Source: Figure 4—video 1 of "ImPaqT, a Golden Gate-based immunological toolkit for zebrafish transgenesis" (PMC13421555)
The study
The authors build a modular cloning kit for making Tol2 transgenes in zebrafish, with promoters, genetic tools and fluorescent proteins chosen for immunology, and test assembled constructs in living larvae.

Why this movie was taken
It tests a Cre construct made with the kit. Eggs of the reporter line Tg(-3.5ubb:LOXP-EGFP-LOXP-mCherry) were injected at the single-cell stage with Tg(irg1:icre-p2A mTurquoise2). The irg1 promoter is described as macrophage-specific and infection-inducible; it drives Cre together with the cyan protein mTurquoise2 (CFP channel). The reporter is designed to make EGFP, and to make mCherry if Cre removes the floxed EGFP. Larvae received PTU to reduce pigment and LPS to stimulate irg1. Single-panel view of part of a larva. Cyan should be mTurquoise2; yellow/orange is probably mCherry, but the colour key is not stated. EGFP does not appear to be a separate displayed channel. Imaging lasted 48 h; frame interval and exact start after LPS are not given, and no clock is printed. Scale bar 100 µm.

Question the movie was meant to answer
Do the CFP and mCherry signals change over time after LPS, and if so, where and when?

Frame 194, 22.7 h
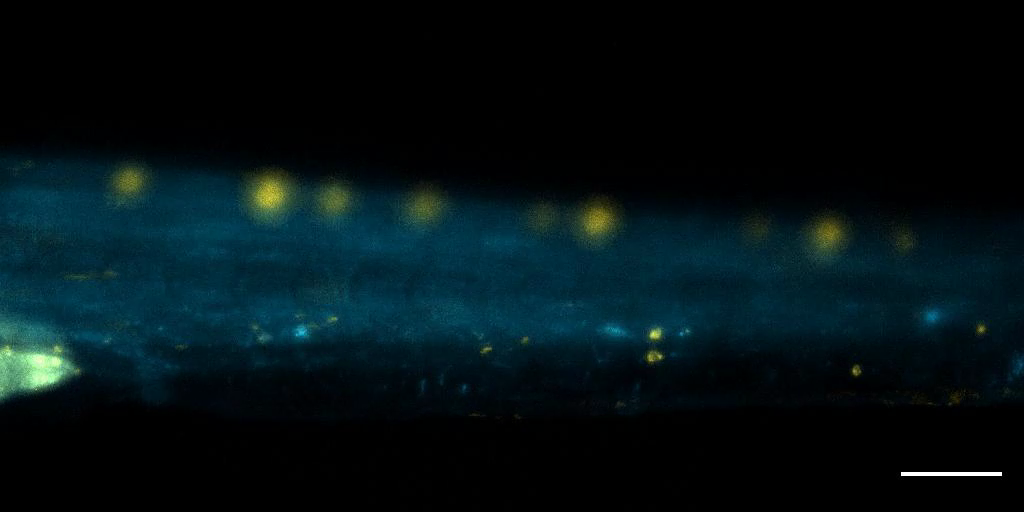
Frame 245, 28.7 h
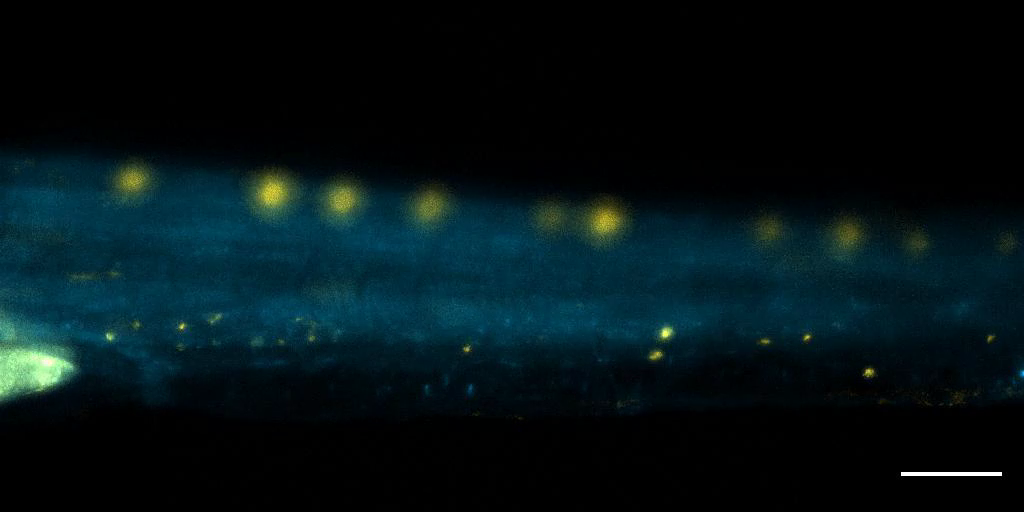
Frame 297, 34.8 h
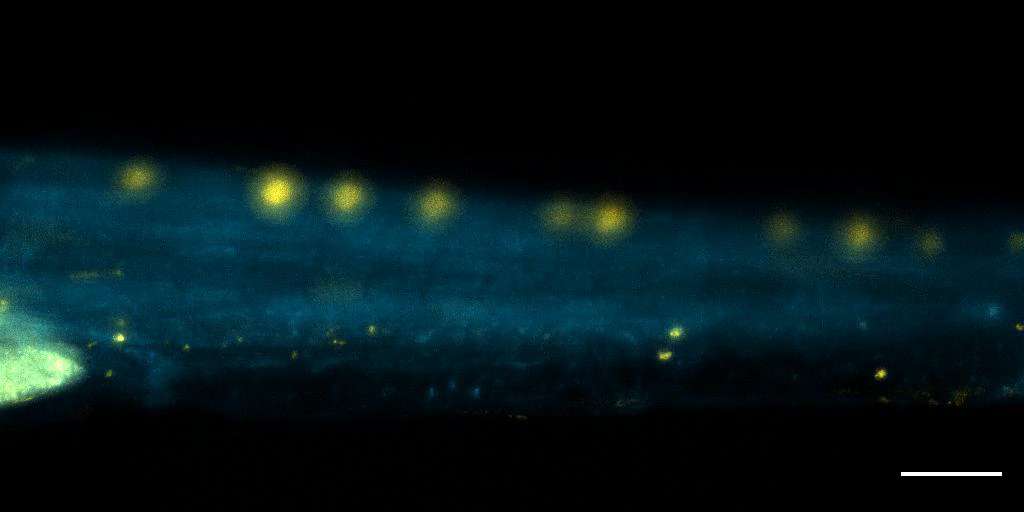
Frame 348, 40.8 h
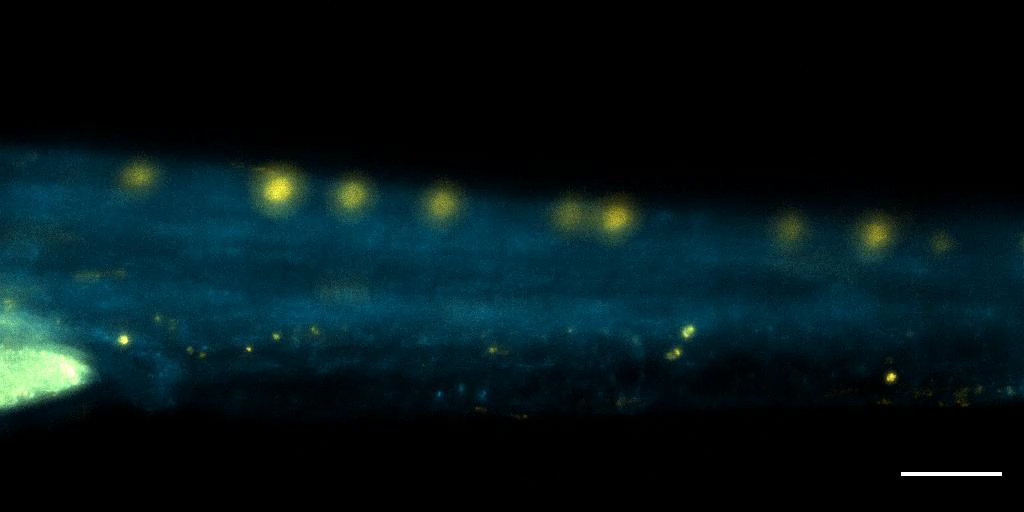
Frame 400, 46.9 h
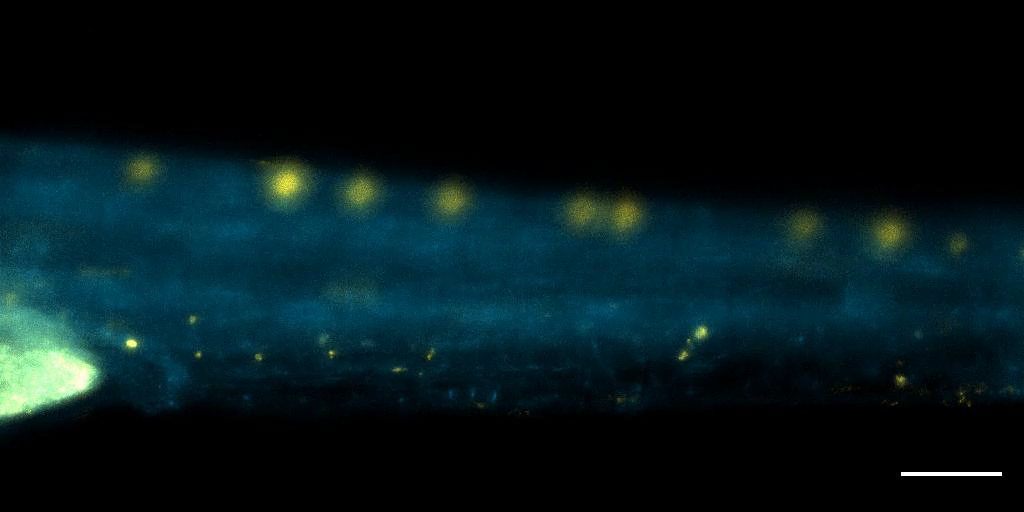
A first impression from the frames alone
The anchored body is not there at the start: it appears near 22.7 h as a pale dual-signal body, then becomes strongly mCherry-channel positive. Seen: the site is empty of any comparable body in the close-ups up to 21.9 h. A pale body with signal in both channels is there at 22.7-24.6 h. At 26.0 h it has a second small body against it. It is more strongly mCherry-channel positive at 28.7-30.1 h and bright to 48 h. The summary groups it with fixed autofluorescent bodies like those in the control, but late appearance and a shift in channel balance at one site are not what a static pigment cell would do. Inference: it may be a cell that arrived, settled and gained recombined mCherry, or a resident phagocyte accumulating cargo. A differentiating pigment cell remains possible.

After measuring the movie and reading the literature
Late-brightening fixed spot of undecided origin
One bright fixed spot behind the yolk extension really does appear about 22 hours into the movie and keeps brightening, but slow brightening of fixed spots also occurs in a larva without the Cre gene, so the movie cannot tell whether it is a pigment cell or a macrophage that switched on mCherry.

The first reader noticed that a fixed yellow body behind the yolk extension is missing at the start, comes up pale near 22.7 h and then turns strongly yellow, and argued that a static pigment cell would not do this.

The late appearance is real, for this one body in one larva. There are 97 distinct images, one per half hour. Yellow signal at the drift-corrected site is flat to 21.5 h, first clear at 22.0 h, 48 units at 24.5 h, 164 at 32.5 h and about 200 at the end. The body then hardly moves, while other puncta pass. The change of colour is not established: the site sits on a cyan tissue edge worth about 18 units, and with that removed cyan follows yellow at 0.1-0.16 without falling. Peak pixels are paler in the first hour, but within the fluctuation of empty tissue.

What is it? The decisive test, an equal late-appearing body without Cre, came out against autofluorescence: 0 of 8 ventral and 0 of 15 dorsal control bodies rise from absent to full brightness. In the Cre larva only 1 of 3 other bright fixed ventral bodies appears late, at about 12 h. On the other side, slow brightening of fixed bodies is common without Cre. Five of 15 dorsal control spots brighten at least threefold, three of them from under 15 units. Two of 8 ventral control bodies brighten over threefold, and dim pale bodies come up late beside the control yolk tip while empty muscle stays dark. One control body also has weak cyan. So late brightening and immobility do not prove recombination, while the size of the rise is unmatched in one control larva that may differ in stage or gain. Colour cannot decide, because fixed and mobile bodies have similar ratios.

I lean to a maturing pigment cell (about 50%) over a parked recombined macrophage (about 35%). Identity and cause are untested. Larval iridophores do occupy dorsal and ventral tail positions, and one stripe still forms at 4-5 dpf.

The paper already displays the body. All 11 spots I read from the 33 h mCherry panel of Fig. 4D match the 32.5 h image, with this body as the bright left-hand spot; no other time matches more than 5. The panel is presented as macrophage-specific mCherry. The caution concerns this one spot of 11, not the moving cells or the paper's main claim. A spectral scan, a macrophage marker, or several Cre-free siblings would settle it.

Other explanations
A recombined macrophage that parked and accumulated mCherry: about 35%. FOR: the larva carries Cre; onset follows the cyan phase; appearance from nothing to full brightness is unmatched in 23 control bodies; mobile yellow and pale cells are near the site. AGAINST: no arrival can be linked, the faint speck is already in place while brightening, and it stays for 24 h. Colour is neutral: B/R is 0.29 at 35 h, with 0.21-0.27 for three other fixed bodies and mostly 0.2-0.3 for mobile puncta.
A resident phagocyte filling with fluorescent cargo: about 10%. FOR: puncta lie against it at 23.5 and 25.5 h. AGAINST: brightening is smooth, not stepped.
A body coming into focus from another depth: about 5%. FOR: the larva grows and drifts and no depth data exist. AGAINST: nearby texture stays registered at r=0.97-0.99.

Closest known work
PMC13421555 (source, opened): nearest; same larva and same body in Fig. 4D, shown as macrophage mCherry. Left as new: only its time course (onset 22 h, fixed for 24 h) and the caution that it is not separable from autofluorescence.
PMC3711038 (mpv17/transparent; passages opened): larval iridophores in dorsal and ventral trunk and tail, yolk-sac stripe forming at 4-5 dpf. Same: places and developmental window. Differs: visible pigment, no fluorescence time course.
PMC12886890 (irg1 knock-in GFP; passages opened): LPS-induced macrophage reporter; no Cre tracing of tail cells in the passages read.
PMC12376317 (PTU imaging; passages opened): nothing on such bodies.
Other searches seen as titles and abstracts only; none describes this body.

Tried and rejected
My first draft said that other fixed ventral bodies in this larva rise from near zero. Careful linking and viewing showed those tracks had lost the bodies: 2 of 3 are visible early. Claim withdrawn. The ventral counts in a check are rejected for the same reason: three control bodies scored as rising from under 15 to over 100 are plainly visible at 0 h. Dorsal counts are kept, but spot neighbours and landmark errors of 1.6-2.5 px make single values uncertain.
Backward tracking of control pale bodies (c1-c5) wandered into yolk glow; replaced by fixed windows with empty muscle windows. Muscle-block drift (up to 40 px) was replaced by the nearby cloaca patch. The first Fig. 4D match at 1.84 px per px failed; a scale scan gave 11 of 11 at 2.3. Checks ended in script errors and a check returned nothing.

